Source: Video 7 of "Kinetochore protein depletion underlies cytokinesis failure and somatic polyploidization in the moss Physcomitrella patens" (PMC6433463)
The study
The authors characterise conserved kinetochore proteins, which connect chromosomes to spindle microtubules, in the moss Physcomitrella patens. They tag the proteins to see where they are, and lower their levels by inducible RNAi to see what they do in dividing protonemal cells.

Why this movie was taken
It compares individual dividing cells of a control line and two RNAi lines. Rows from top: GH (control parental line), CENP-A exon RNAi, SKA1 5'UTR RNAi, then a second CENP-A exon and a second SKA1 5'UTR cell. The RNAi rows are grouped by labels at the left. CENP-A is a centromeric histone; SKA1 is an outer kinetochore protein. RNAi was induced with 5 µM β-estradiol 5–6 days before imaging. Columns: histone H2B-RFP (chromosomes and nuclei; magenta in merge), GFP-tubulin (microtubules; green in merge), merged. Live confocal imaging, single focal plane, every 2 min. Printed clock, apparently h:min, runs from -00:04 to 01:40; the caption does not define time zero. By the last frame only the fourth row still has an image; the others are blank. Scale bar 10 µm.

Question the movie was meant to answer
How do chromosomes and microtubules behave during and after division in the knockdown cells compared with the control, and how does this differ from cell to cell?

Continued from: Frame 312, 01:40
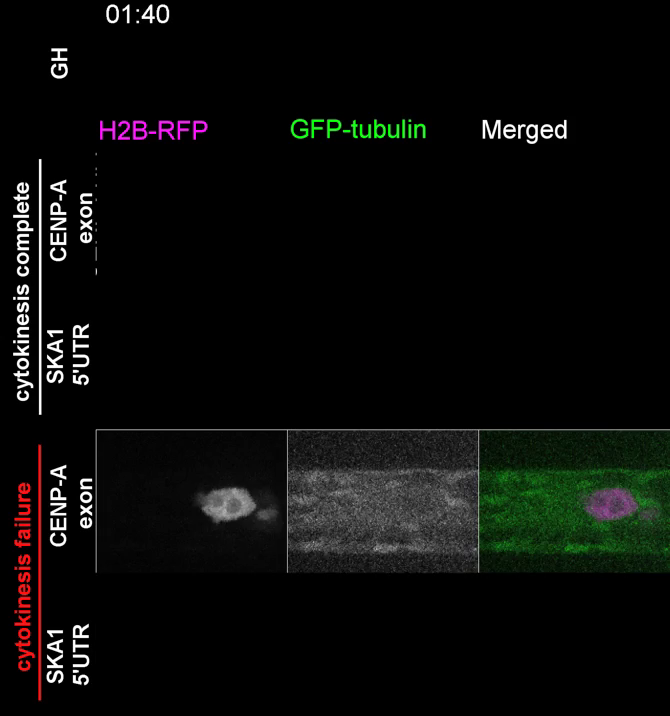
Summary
Moss kinetochores built on CENP-A chromatin, with SKA1 in their outer layer, couple chromosomes to an acentrosomal spindle. After segregation, a phragmoplast between the daughter nuclei expands outward and guides cell-plate assembly. The control separates its chromatids at about 00:00, carries its phragmoplast to the side walls by 00:20 and moves its nuclei apart as the last remnants clear by about 00:40. One cell of each RNAi line follows a similar course despite brief lagging chromatin.

The other two cells start scattering their chromosomes at 00:00, when control sisters part, and keep them dispersed around a compact tubulin mass at 00:20. Both seem delayed rather than permanently blocked. The SKA1 cell starts re-forming small nuclei at about 00:40–00:42 and forms a brief phragmoplast-like array at 00:48; the CENP-A cell regathers its chromatin into two clusters by 00:34 and expands its array at 01:00–01:02. Neither keeps its nuclei apart: the SKA1 cell's lobed nuclei touch by 01:06, and the CENP-A cell's nuclei abut by 01:40. These late approaches indicate missing or incomplete partitions.

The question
The movie answers this partly. It clearly shows two outcomes within each RNAi line. The milder cells show small segregation errors but align (-00:04), separate chromatin and expand phragmoplasts much like the control (00:10–00:20). The severe cells scatter chromosomes (from 00:00), build phragmoplast-like arrays late (SKA1 00:48, CENP-A 01:00–01:02) and then bring nuclei together (SKA1 touching by 01:06; CENP-A 01:28–01:40). The severe SKA1 cell ends with many nuclear lobes, the CENP-A cell with two main nuclei.

Failure is inferred from nuclear positions because no plate is labelled here. The study's FM4-64 movie supports it: a control and a mildly affected SKA1 cell build a continuous plate, whereas an SKA1 cell with persistent laggards shows none. The first SKA1 cell's recording stops before disassembly. With two cells per line, one focal plane and no measure of knockdown, neither frequencies nor the cause of variation can be judged.

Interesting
1. Both severe cells' arrays appear to reach the side walls, yet their nuclei later meet. Microtubule expansion may be separable from making a stable plate, perhaps because chromosomes lingering in the midzone disturb vesicle delivery or midzone organisation. Confidence is moderate: the SKA1 array was weak, and the FM4-64 cell without a plate loosened its array rather than hollowing it to the walls. FM4-64 or a callose marker with tubulin in z-stacks, in cells that do hollow, would show whether a plate forms and is lost.

2. The severe cells' arrays reach the walls about 30 minutes (SKA1) and 45 minutes (CENP-A) after the control's. The delay is clear, its cause uncertain. In the study's missegregation movie, a CENP-A cell and a CENP-X cell hold metaphase for over an hour before scattering, as a checkpoint would predict, and Arabidopsis checkpoint proteins gather at unattached kinetochores (PMC2728542). Here, however, the delay follows scattering, so it could also be slow mitotic exit or a midzone that cannot expand. A cyclin B reporter, tagged MAD2 and a sister-cohesion marker would separate these.

3. The CENP-A cell's rounder nucleus crosses the former midzone at about 1.4 µm per minute toward its nearly stationary sister, whereas control nuclei separate. Nuclear transport may continue without a wall and so crowd the nuclei together. Confidence is high for the approach, low for the mechanism. Microtubule or actin depolymerisation and kinesin mutants would identify the driver; longer imaging would reveal any fusion.

